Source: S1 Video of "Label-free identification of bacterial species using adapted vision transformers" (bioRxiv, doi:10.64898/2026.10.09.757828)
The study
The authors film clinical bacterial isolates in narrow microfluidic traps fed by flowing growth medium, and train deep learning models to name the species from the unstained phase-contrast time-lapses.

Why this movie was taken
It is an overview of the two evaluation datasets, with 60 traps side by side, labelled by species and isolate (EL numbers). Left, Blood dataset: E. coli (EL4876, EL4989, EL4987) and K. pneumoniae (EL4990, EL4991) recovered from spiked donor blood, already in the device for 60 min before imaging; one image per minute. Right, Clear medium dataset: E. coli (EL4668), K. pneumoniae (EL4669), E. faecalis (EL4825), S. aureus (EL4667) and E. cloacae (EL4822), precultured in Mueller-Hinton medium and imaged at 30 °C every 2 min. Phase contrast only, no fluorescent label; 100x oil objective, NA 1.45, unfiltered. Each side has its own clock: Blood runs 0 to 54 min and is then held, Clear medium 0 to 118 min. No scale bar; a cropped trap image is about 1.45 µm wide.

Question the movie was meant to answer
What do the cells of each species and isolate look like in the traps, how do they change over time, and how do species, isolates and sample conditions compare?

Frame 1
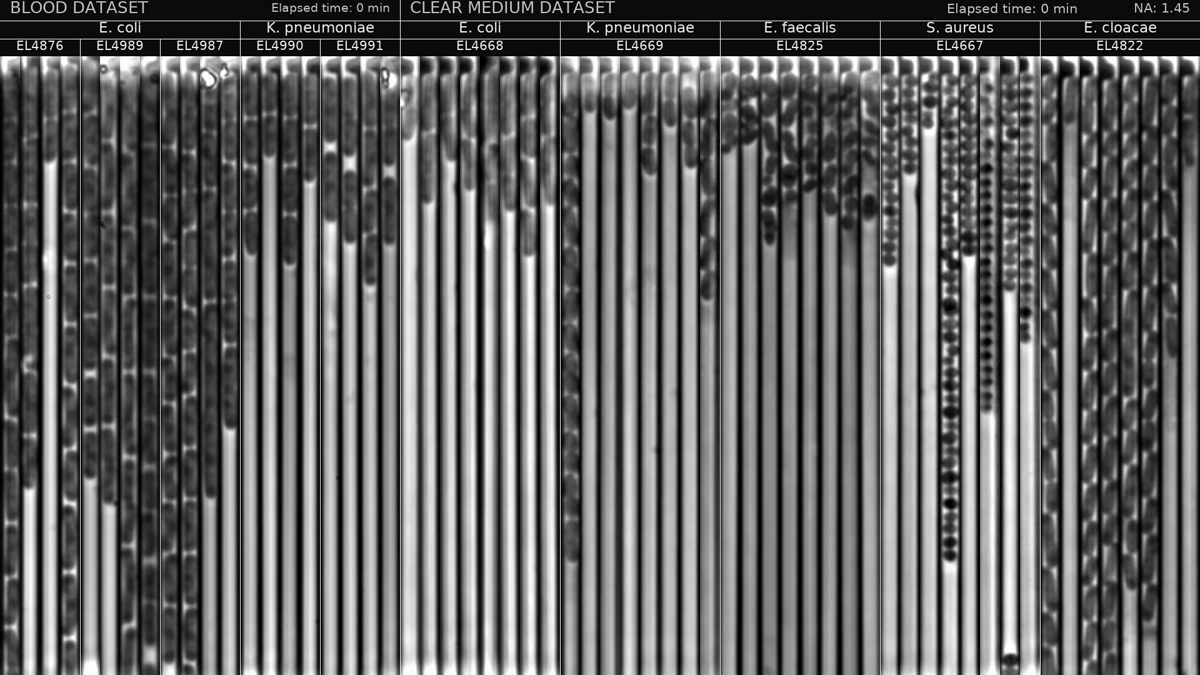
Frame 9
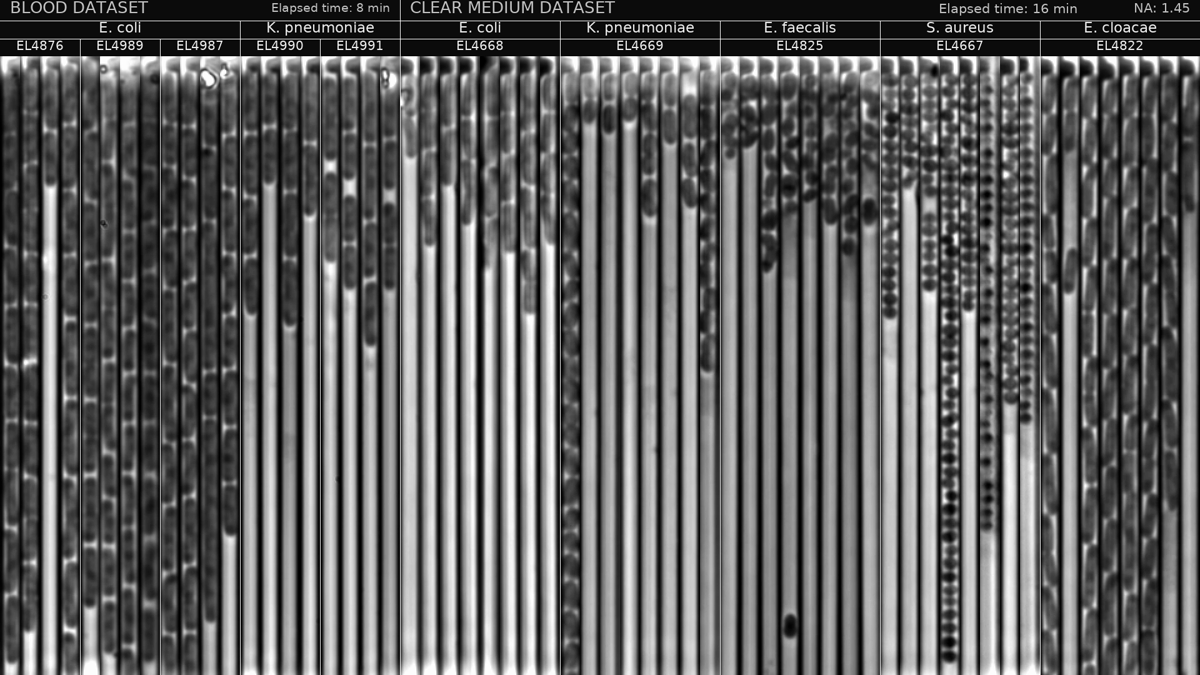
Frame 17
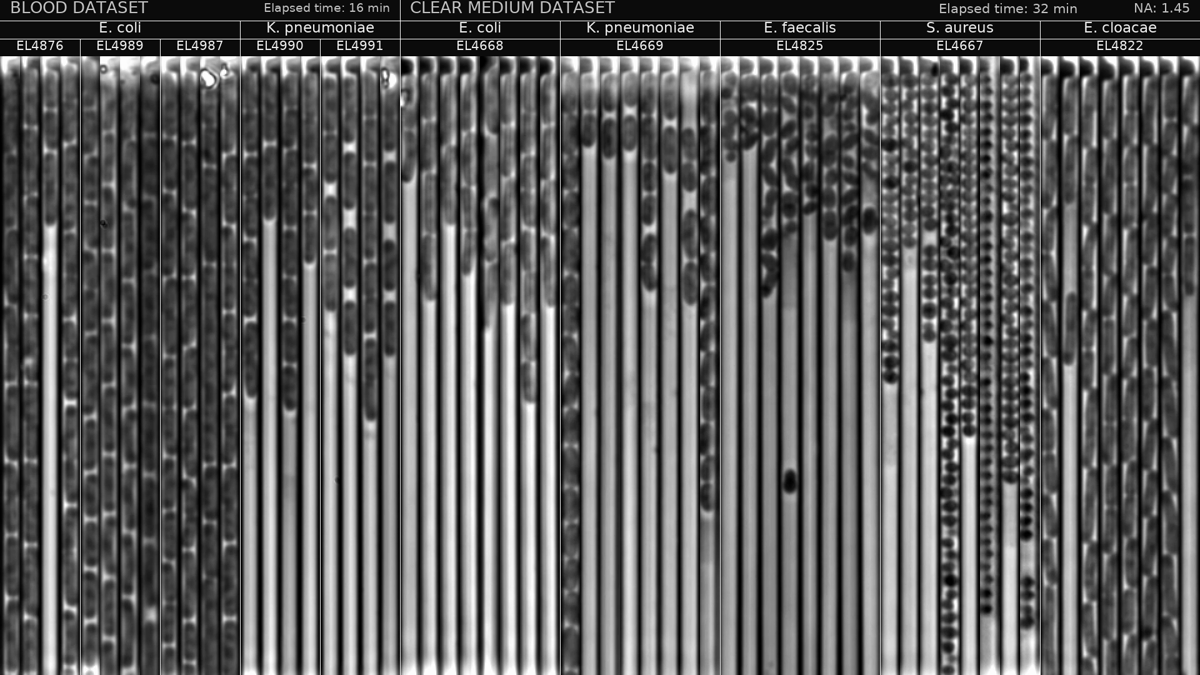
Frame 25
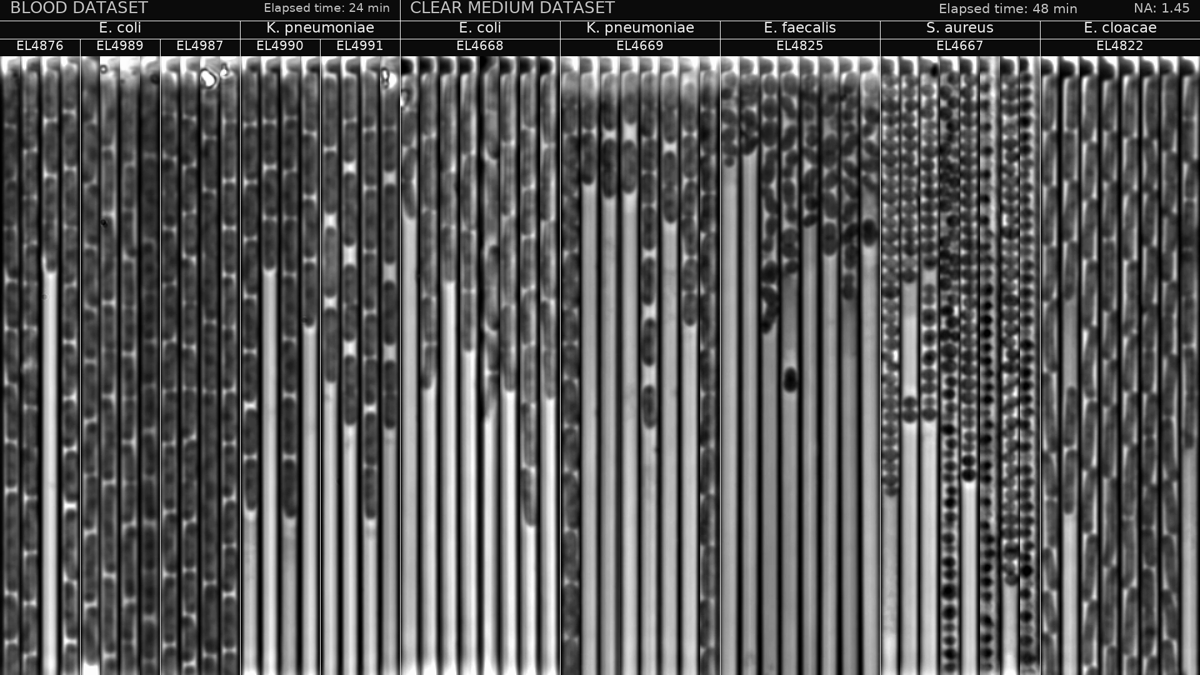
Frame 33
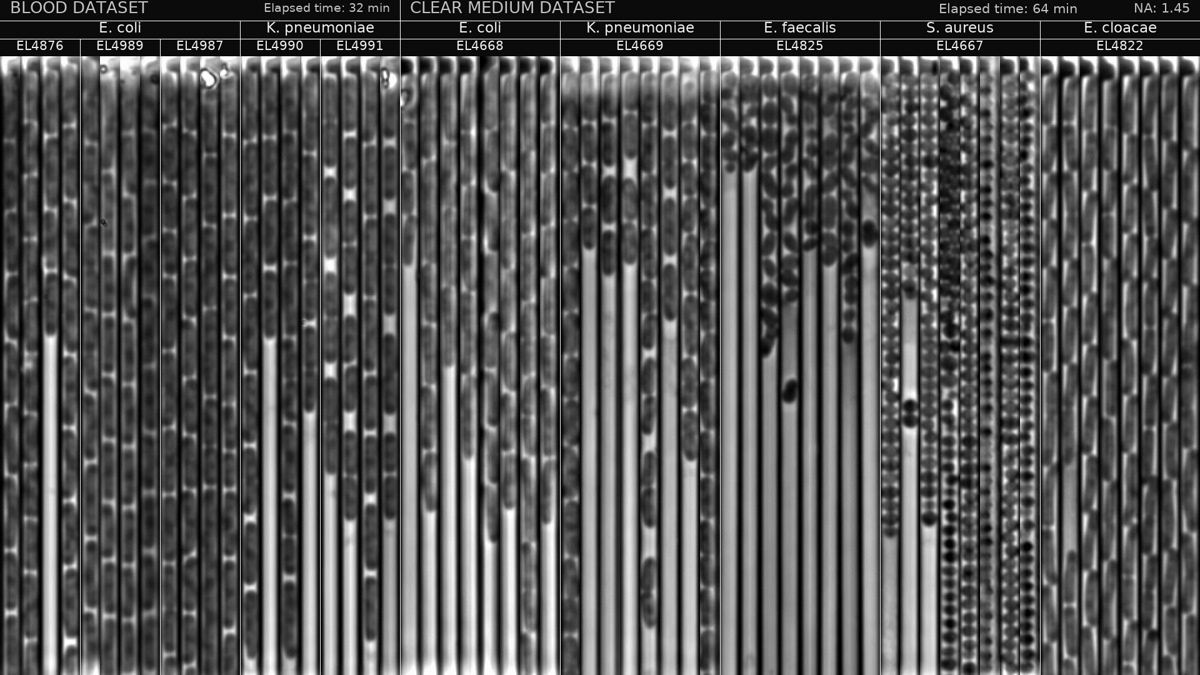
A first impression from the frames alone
K. pneumoniae starts as short cells that lengthen before dividing, so its early acceleration looks like a cell-size reset. Seen: in the first ~12 min this file is a row of short, rounded rods with closely spaced bright junctions. By about 32-48 min the spacing between junctions is clearly larger, perhaps near double by eye, and new junctions then appear within the longer cells. Over the same period the isolate speeds up. Known: bacteria leaving slow growth usually raise growth rate and size before division rate catches up. Inference: the early file extension is mainly elongation with delayed division, and junction spacing is an unlabelled readout of lag exit. If so, cell length in this dataset carries physiological state as well as species, and a classifier could learn either. The notes measured file length only, so this division delay is undescribed.

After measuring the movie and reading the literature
Klebsiella cells start short, then divide late, longer
In one movie of one Klebsiella strain, cells newly placed in tiny channels first split into very short cells, then hardly divided for about 20 minutes while lengthening ever faster, and afterwards divided at about one and a half times the earlier length.

What could not be tested comes first: there is no steady-growth preculture, no frame before loading, no temperature control, and no independent movie of this isolate, since S5 Video repeats trap 30 of this one. The cause is therefore open, and the claim covers K. pneumoniae EL4669 in this movie only.

Within that limit the first reader saw correctly, with one correction. In the nearly full trap the gap between junctions does not simply start small: it falls from 36 px to about 27-30 px by 10-16 min, as many cells finish dividing, and then rises to 53 px at 50 min, when new septa form. The rise survives all five septum thresholds tried.

Tracking gives the size change. Septa were first scored in cells of 41-49 px (9 divisions, from 2 of 8 traps) and later in cells of median 70 px (109 divisions, 8 traps). The change is gradual, and length still creeps up at the end. Between 24 and 40 min there was 1 division where the later rate predicts 14. Specific elongation roughly doubled, from about 0.03 to 0.06 per 2 min, though the earliest values rest on a few crowded traps.

The cleanest evidence is from cells with open space below. In 3 of 3 with two readable cycles, the first elongation was 2.5-2.65 fold over 36-44 min and the second 2.1-2.3 fold over 24-26 min; a fourth agrees for its first cycle. Crowding cannot explain these.

Several measurements cut the other way. The file tip of trap 29 alone fits a constant rate plus a non-growing offset. Trap 32 was already near 0.05 by frame 5. E. coli showed no clear rise in division length. Blood K. pneumoniae, an hour in the device, had a nearly flat elongation rate, but their spacing also rose early, from few lineages, so they are not a clean control.

'Lag exit' is plausible but not shown: cultures had been diluted and grown for two hours at 37 °C, then imaged at 30 °C. Late-culture slowdown, loading or temperature could each do it.

The paper does not report this in the parts read; S2 Fig shows an EL4669 series without comment, and some figures stayed unopened. Elongation ahead of division on return to growth is known in E. coli and Salmonella (PMC13018629). What is left as new is a tracked K. pneumoniae case with an initial shortening round and a near-synchronous pause. Cell length could mislead a classifier early on, since length and division pattern are usable cues in this device (PMC12416834), but that is untested.

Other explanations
Loading stress or the 37 to 30 °C shift briefly blocking division: not testable here; about 45% as the trigger. 
Ordinary synchronous cell cycle without a size reset: explains part of the near doubling, since spacing rises and falls with each round and Blood lineages do the same, but not the 45 to 70 px change in division length or the 3 of 3 unequal cycles; about 8% as the whole story. 
Weak early septa: the rise survives 5 of 5 thresholds and appears in isolated cells; about 3%. 
Tilt or overlap: profiles steady in 2 of 2 traps, isolated cells agree; cell-by-cell axis length was not measured; about 5%. 
Non-growing cell at the trap end making the file seem to accelerate: compatible with the tip curve of trap 29 alone, but 3 of 3 isolated cells also speed up; about 5%.

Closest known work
Nearest: PMC13018629 (opened by passages): E. coli and Salmonella resuspended from stationary phase enlarge from about 1 to 5 µm3 in about 2 h, elongation before division, with a time-varying division rate. Same: division lags elongation and size rises. Left as new: tracked cells in a clinical K. pneumoniae isolate, an initial shortening round of divisions, a near-synchronous pause, and its presence after 2 h regrowth. 
PMC6217170 (opened by passages): starved E. coli on glucose pulses elongate through lag before a first division limited by FtsZ. Differs: slow pulsed feeding, mechanism tested. 
PMC12416834 (opened by passages): same group and device, includes K. pneumoniae; row-averaged images keeping only division pattern and cell length still classify. Differs: no change of length after loading in passages read. 
Abstracts only: PMC4822139, PMC8858994, PMC3723540. No hit described this in K. pneumoniae, in a limited search.

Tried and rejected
Weak-septum artefact. Tilt or width change. S5 Video as an independent repeat: same trap. Early profile stretch in sparse traps gave spurious values (up to 0.118 in trap 34), not used. Blood as a clean negative control: withdrawn for spacing, kept only for its nearly flat elongation rate, and EL4991 rises to 0.039 in its last bin. Extending the claim to other clear-medium species: withdrawn for E. coli division length; suggestive only for E. cloacae. Low-threshold late spacing mixes in internal texture. Link between early classifier errors and cell length: could not be tested.

